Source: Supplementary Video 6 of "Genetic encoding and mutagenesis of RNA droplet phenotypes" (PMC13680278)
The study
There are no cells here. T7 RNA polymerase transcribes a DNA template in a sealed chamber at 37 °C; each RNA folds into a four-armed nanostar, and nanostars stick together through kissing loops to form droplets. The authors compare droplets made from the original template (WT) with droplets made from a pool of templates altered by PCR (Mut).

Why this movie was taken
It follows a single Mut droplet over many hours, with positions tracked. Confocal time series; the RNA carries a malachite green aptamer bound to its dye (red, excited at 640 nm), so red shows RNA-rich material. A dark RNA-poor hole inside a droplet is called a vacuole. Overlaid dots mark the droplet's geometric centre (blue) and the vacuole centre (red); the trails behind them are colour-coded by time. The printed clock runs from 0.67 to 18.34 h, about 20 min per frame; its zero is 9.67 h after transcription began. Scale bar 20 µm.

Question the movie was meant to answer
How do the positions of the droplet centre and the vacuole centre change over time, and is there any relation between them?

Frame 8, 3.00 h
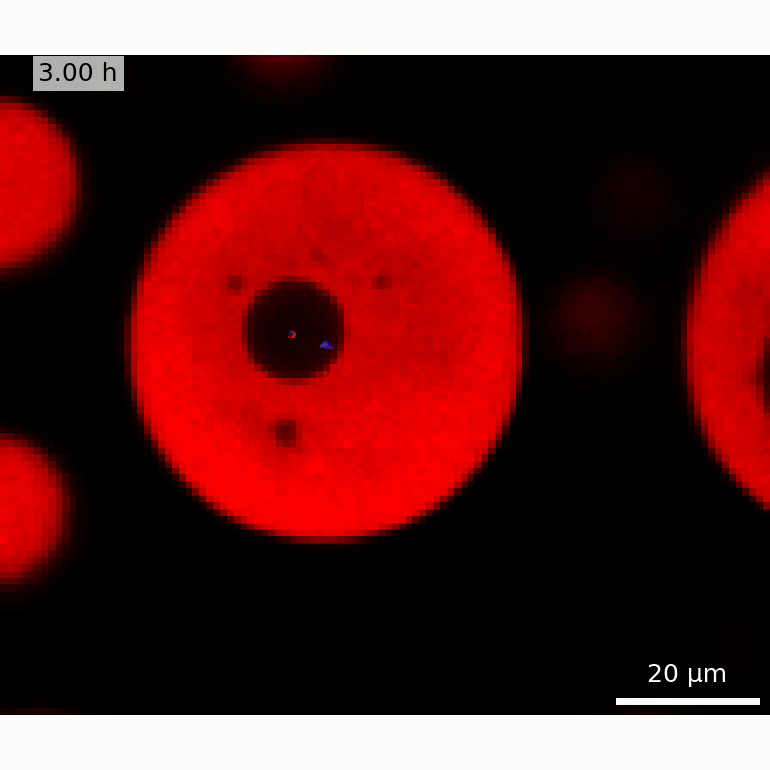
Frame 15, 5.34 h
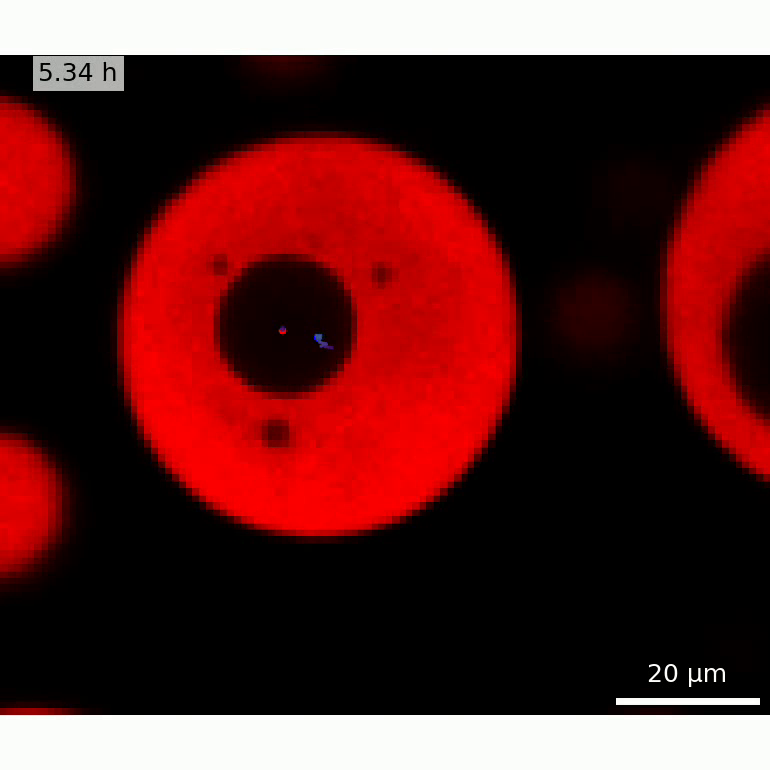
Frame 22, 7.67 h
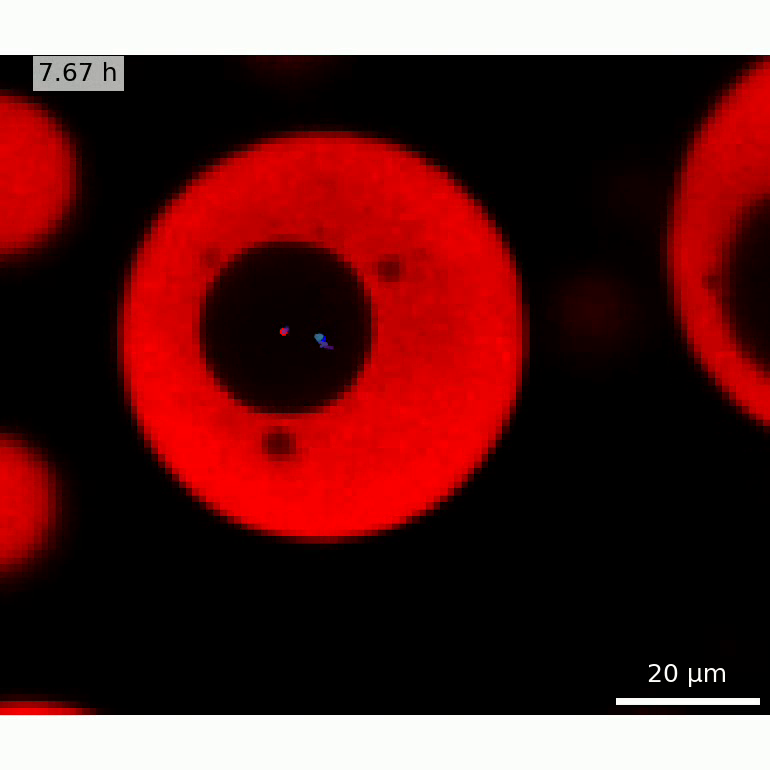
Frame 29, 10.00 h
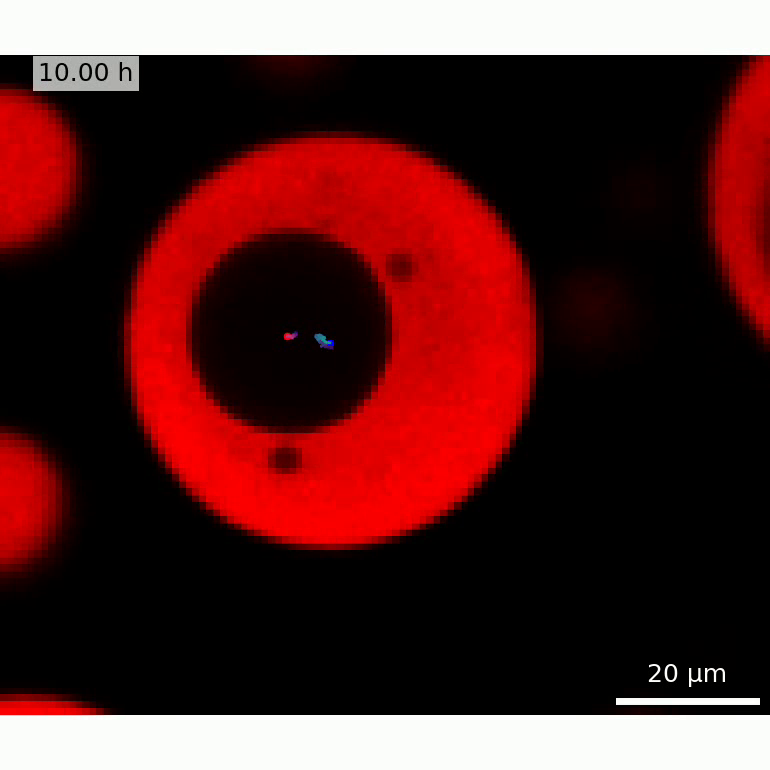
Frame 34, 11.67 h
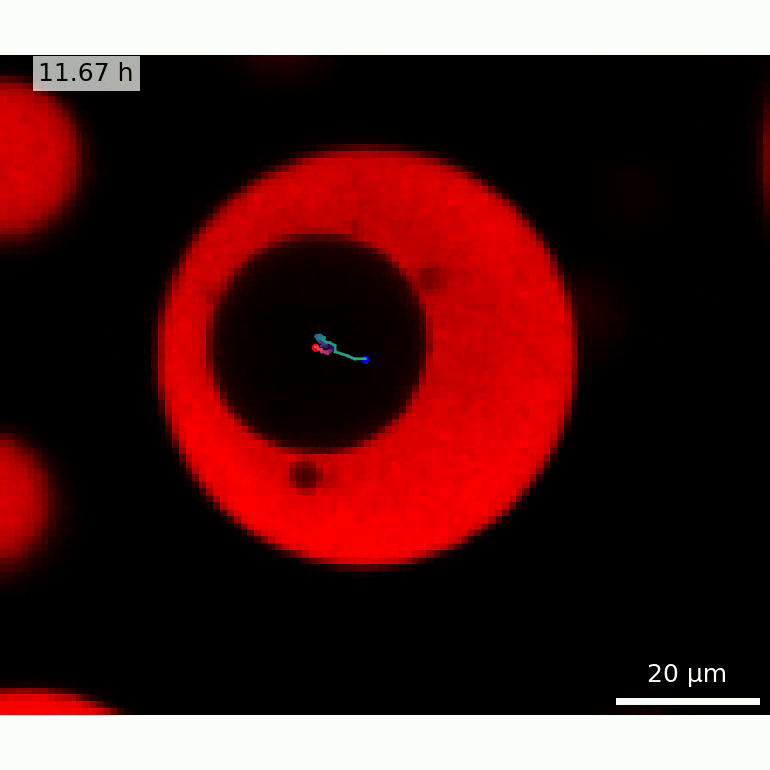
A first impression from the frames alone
A second droplet may also travel with its vacuole trailing. Seen: the neighbour slides mainly along one direction from about 5 to 11 h. In its visible part, the vacuole sits several µm behind the droplet's midline relative to that direction, and the thicker RNA region leads. The tracked droplet later does the same on a different heading. Inference: thick side first may be a property of moving vacuolated droplets, and each droplet's own asymmetry could set its heading. Much of the neighbour is out of view, so its sideways offset is unknown, and its small sideways reversal is not explained.

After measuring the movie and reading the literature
Hollow RNA droplets move with the hole behind
In one field of RNA droplets with holes, droplets that were moving nearly always went with their solid side in front and the hole behind (92 of 99 hourly steps), but what drives them, and whether the lopsidedness sets the direction beforehand, is not settled.

The tests that speak against a strong claim come first. At onsets of motion after two hours of rest, the earlier vacuole offset pointed backward in only 7 of 11 testable cases, and 22 further onsets had no vacuole in plane. Predictions of a rolling mechanism failed across the field: the offset fell in 13 of 30 long movers and focus was lost in 15 of 30. No z-stack, tilt or flow data exist to test a cause, and only one field is available.

What is seen is clear. The first reader's neighbour slides about 20 um between frames 7 and 28, with its vacuole 4-6 um to the rear. The missing part can be recovered: the movie is a mirrored crop of Supplementary Video 2, 31 frames later (r=0.967). There the neighbour's vacuole is about 9 um off-centre some five hours before it moves. It first goes partly sideways, during contact and fusion, then turns onto its own axis, about 177 degrees from the vacuole. That accounts for the unexplained reversal.

Across the field, the vacuole was behind in 92 of 99 hourly steps over 2 um, in 26 of 30 track segments, and in 38 of 39 steps over 4 um. Random angles per segment never matched this in 5000 trials. Excluding fusions and net growth leaves it unchanged. The vacuole is carried along in the same direction, so it is not an edge-detection shift. Thick side first therefore describes moving droplets in this field; that asymmetry sets the heading in advance is plausible but unproven.

The paper plots a related angle, between the droplet's step and the change in relative vacuole position, and infers mass displacement. It draws the vacuole at the rear but does not plot position against heading. With spheres assumed, mass displacement gives a median 10% of the observed travel, so it looks too small alone.

For the cause, I lean to some drive along the vacuole axis that carries both together, at about 45% and by elimination. Gravity rolling stays at 20%: the two closely followed droplets blur as predicted while the other stays sharp, and WT droplets rest on the glass, but the field does not bear it out. Pull from contacts and merging also remains possible.

The nearest known case is popping DNA droplets, which also move away from their vacuole. What is left as new is the counted position rule for slow motion with intact vacuoles.

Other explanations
1. Gravity roll on the glass (20%, inference). For: right direction; droplets touch the glass and are near-spherical (WT z-stack); vacuole blurs with travel in the neighbour (edge gradient 0.196 to about 0.04 per px) and tracked droplet (0.203 to 0.072) while the other stays sharp, so not stage focus; net travel <=1.76 R per segment. Against, in the field: focus loss in only 15 of 30 long movers, with 1 still segment as control, so uninformative; offset falls in only 13 of 30, median rising 10.0 to 10.9 um where a no-slip roll predicts 6.7; sharpness against travel rho -0.11, p 0.29, segment level p 0.59, though windows >8 um lose sharpness more often (71% against 15%); vacuole area does not shrink with motion; free rolling would take seconds, so strong friction must be assumed.
2. Authors' mechanism, vacuole growth shifts the mass centre (10% as sole driver). Same sign, but the expected shift is a median 10% (max 33%) of travel in 34 windows, assuming spheres and missing out-of-plane vacuoles.
3. Fusion or slow merging pulls toward vacuole-free material (18% as main cause). Likely in the neighbour's first leg (fusion at V2 f46-48). Bias stays with fusions and net growth excluded; contact pull without area change is not excluded.
4. Popping jet (3%): vacuoles stay intact and grow.
5. Drift, focus or segmentation artefact (4%): drift <2 um, headings random, vacuole co-moves.

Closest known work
PMC10275875, Saleh et al. 2023 (opened), nearest: DNA nanostar droplets with a vacuole on one side move toward the opposite side in bursts (median 51 nm/s) when the vacuole POPS. Same geometry; here vacuoles stay intact and motion is a few um/h. It also argues vacuoles are less dense and rise, but reports no rolling. PMC13680278 (source, opened): relative-displacement angle and vacuole-linked motion. PMC12407311 (abstract only): magnetically driven surface-rolling emulsions. Left as new: counted evidence that an intact vacuole's position lies opposite to the heading during slow motion. Searches on buoyancy, rolling and self-righting found no closer case.

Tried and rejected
Offset always precedes and sets heading: 7 of 11 onsets, not established. Rolling as the leading cause: lowered from 45% to 20% after per-segment tests. Vacuole area loss with motion: none. Sharpness as continuous predictor: not significant. Drift, stage focus and abrupt fusion as sole cause: rejected. Checks gave no output and were redone. Videos 3, 4 (bright field) and 5 (model) were not opened.

